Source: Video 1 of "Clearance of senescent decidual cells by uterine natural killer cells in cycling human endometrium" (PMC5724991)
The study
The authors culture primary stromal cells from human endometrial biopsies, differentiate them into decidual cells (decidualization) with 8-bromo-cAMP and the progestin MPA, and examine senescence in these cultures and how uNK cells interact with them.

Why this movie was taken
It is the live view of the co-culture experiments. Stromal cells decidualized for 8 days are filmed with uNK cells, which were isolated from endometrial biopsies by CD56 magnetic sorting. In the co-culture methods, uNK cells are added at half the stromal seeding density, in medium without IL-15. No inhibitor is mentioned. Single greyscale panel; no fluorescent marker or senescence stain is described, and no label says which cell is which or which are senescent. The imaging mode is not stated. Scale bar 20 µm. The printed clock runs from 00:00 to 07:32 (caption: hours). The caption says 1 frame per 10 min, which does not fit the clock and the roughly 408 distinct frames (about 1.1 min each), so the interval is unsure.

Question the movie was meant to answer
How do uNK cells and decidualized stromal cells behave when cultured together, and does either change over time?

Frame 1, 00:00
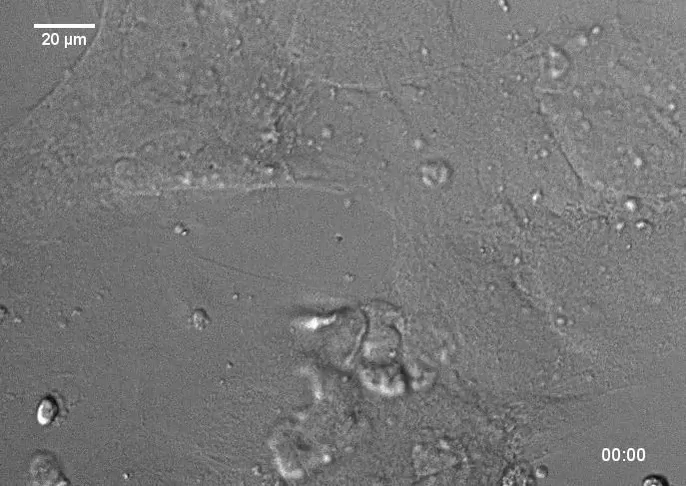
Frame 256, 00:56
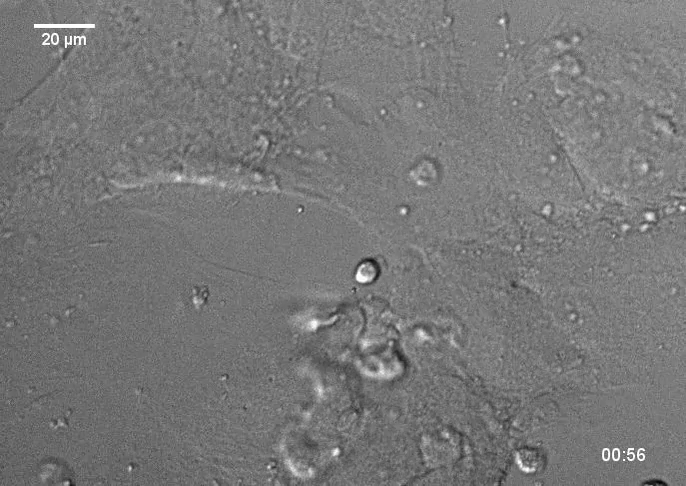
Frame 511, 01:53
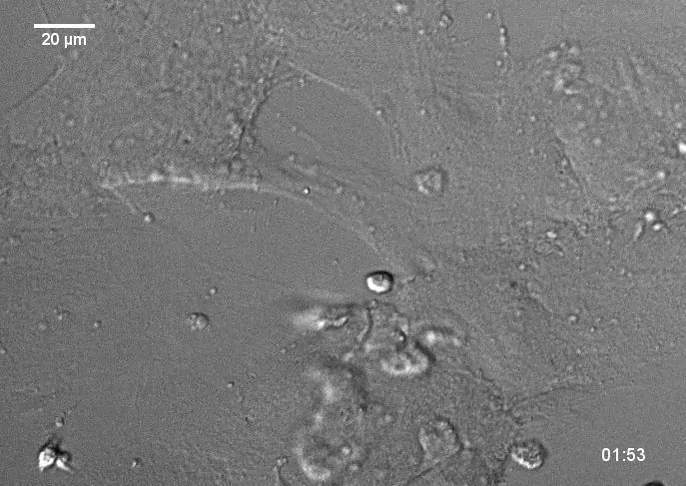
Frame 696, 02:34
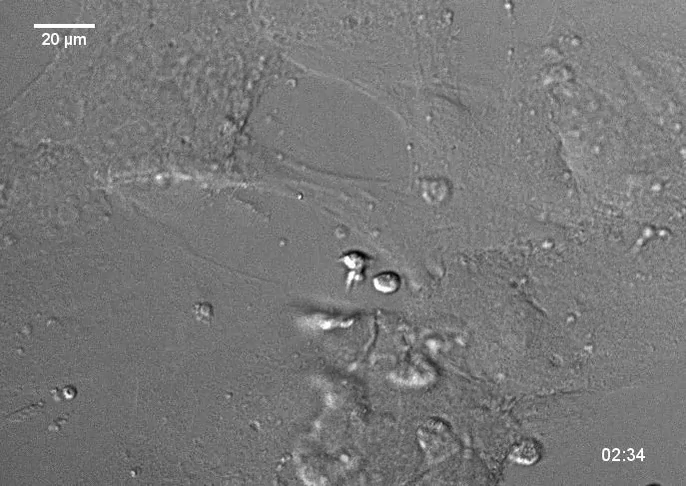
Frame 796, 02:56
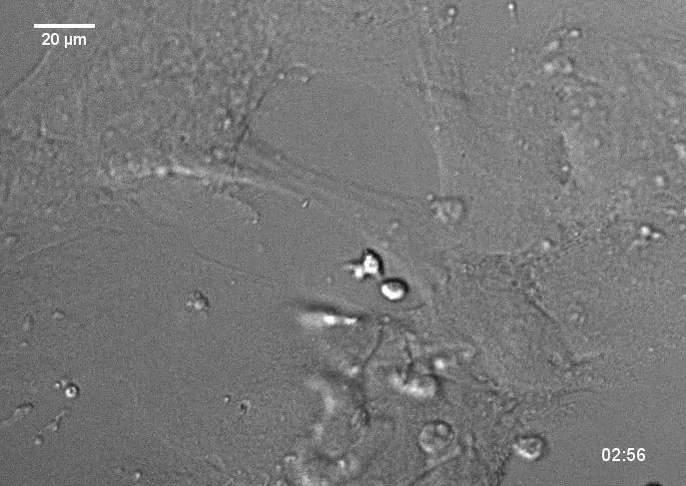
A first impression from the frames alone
A lymphocyte-sized granular body already sits exactly where the new stromal clearing opens and where the bridge is anchored. Frames: a round, low-contrast granular body about 10 µm wide is in the sheet from the start. By 01:30 the rim of the new clearing ends on it, the strands of the bridge later run to it, and the last thread ends there. The notes argued against contact-dependent action because the egg-shaped cell was far from the opening, but did not consider that this body could itself be a lymphocyte on, under or within the stroma. Inference: it may be an interacting uNK cell that weakens local adhesion, a stromal nucleus or retracted lobe, or just a strong adhesion point where the rim is pinned. If it is a uNK cell, the argument against local action weakens a great deal.

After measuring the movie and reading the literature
A granular body meets the new hole's edge
In one film and one event, a cell-sized granular body sits where the bright edge of a new hole in a sheet of womb-lining cells ends, but the edge forms away from it and reaches it last, and the film cannot show what the body is or whether it mattered.

Three tests this finding needs cannot be run: a label for the body, a stroma-only film and a second event. A fourth, locating where the clearing began, was run and failed: before frame 393 the answer depends on the threshold. All that follows is one body and one clearing.

The body is real. It lies in the sheet from frame 1, is about 9-10 µm wide, the size class of the free rounded cells, and has about half their contrast. The bright rim and lower border of the second clearing meet at its left side by frames 397-401, strands run to it, and the last thread ends on it.

Does the clearing open there? By eye the bright rim lies up-left at frames 305-377, ends short of the body at 389, and touches it at 393-397. So the visible rim reaches the body last, 1 of 1. Yet the sheet 9-21 µm from the body was already about as smooth as bare ground in many frames from 241 on, and at frame 385 that smooth patch lay 24-36 px (8-12 µm) from the body's centre at every threshold. Thin cover and bare ground cannot be told apart, so I withdraw a distant start. About 30% of nearby sheet lies as close to the clearing as the body does, so chance is a fair account.

The body is not pinned to the dish. It travels 25 µm in frames 641-945 and 10 µm more by 1057, at a steady distance from the edge over 697-945. One adjacent granule follows it; of three other patches one follows in x only and two do not. It remains on the rim to the end.

What it is stays open. A stromal lobe, vacuole cluster or remnant is my best reading (about 55%); a bystander lymphocyte is about 30%, a nucleus about 8%, and a lymphocyte that helped thin the sheet about 7%. Slow drift is weak evidence, because the egg-shaped cell also becomes almost still once parked. About two similar bodies elsewhere have no clearing beside them, too few to test anything.

The first reader was right that the body exists and is where the rim and strands meet, and right to list non-lymphocyte readings. A role in causing the clearing is neither shown nor excluded.

The source's Video 1 text, Fig. 5 and its supplement do not describe the body. Fig. 5C shows islets with uNK cells and none visible without, at 18 h. Muscle-cell sheets open holes by contraction without immune cells. What is new is a description of one junction. CD56, a nuclear dye, z-stacks and stroma-only films would decide.

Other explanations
(1) A lodged uNK cell or other leukocyte, bystander: about 30%. For: size, roundness, granularity, present from the start. Against: half the contrast; drift 0.05 µm/min in frames 1-361 versus about 3 µm/min for the arriving egg-shaped cell. That is weak, because the egg cell also becomes almost still once parked.
(2) A lodged uNK cell that locally weakened the sheet: about 7%. For: thin sheet lay 9-21 µm from the body from frame 241. Against: the bright rim reaches the body last and the body stays attached. Not excluded.
(3) Stromal nucleus: about 8%. Against (inference): small, coarse granules, later squeezed into the rim; the paper reports nuclei enlarge on decidualization.
(4) A fixed adhesion to the dish: disfavoured, since the body travels about 35 µm in frames 641-1057.
(5) Chance meeting of rim and body: compatible with any identity above; 30% of local sheet is as close.
(6) Drift or splice artefact: unlikely; regions move differently and no duplicated kept frames were found.

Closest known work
Nearest opened: PMC10008632 (passages), smooth-muscle sheets without immune cells. Same: contractile sheet, thin stretched cover, opening hole, cells tearing off. Different: cell type, density, scale; no granular node at the edge in the passages read.
PMC5724991 (source, passages): uNK-dependent islets; no local anatomy.
PMC8251835 (passages): uNK killing of senescent decidual cells altered by hyaluronan-CD44; no film of holes in the passages read.
PMC13469578 and PMC5490010: abstracts only.
Left as new: only the description of one granular body at one rim/strand junction. Searches for lymphocytes under stroma gave no relevant match.

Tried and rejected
Withdrawn from my first version: 'the hole first becomes visible about 35 µm away'. A sweep of five thresholds and a sector profile showed smooth sheet closer to the body earlier. The mask does detect the old clearing, but very thin sheet and bare ground overlap in texture. An early search box cut off late frames and was enlarged. Left-field phase correlation failed. Body track after about frame 1057 is less certain.

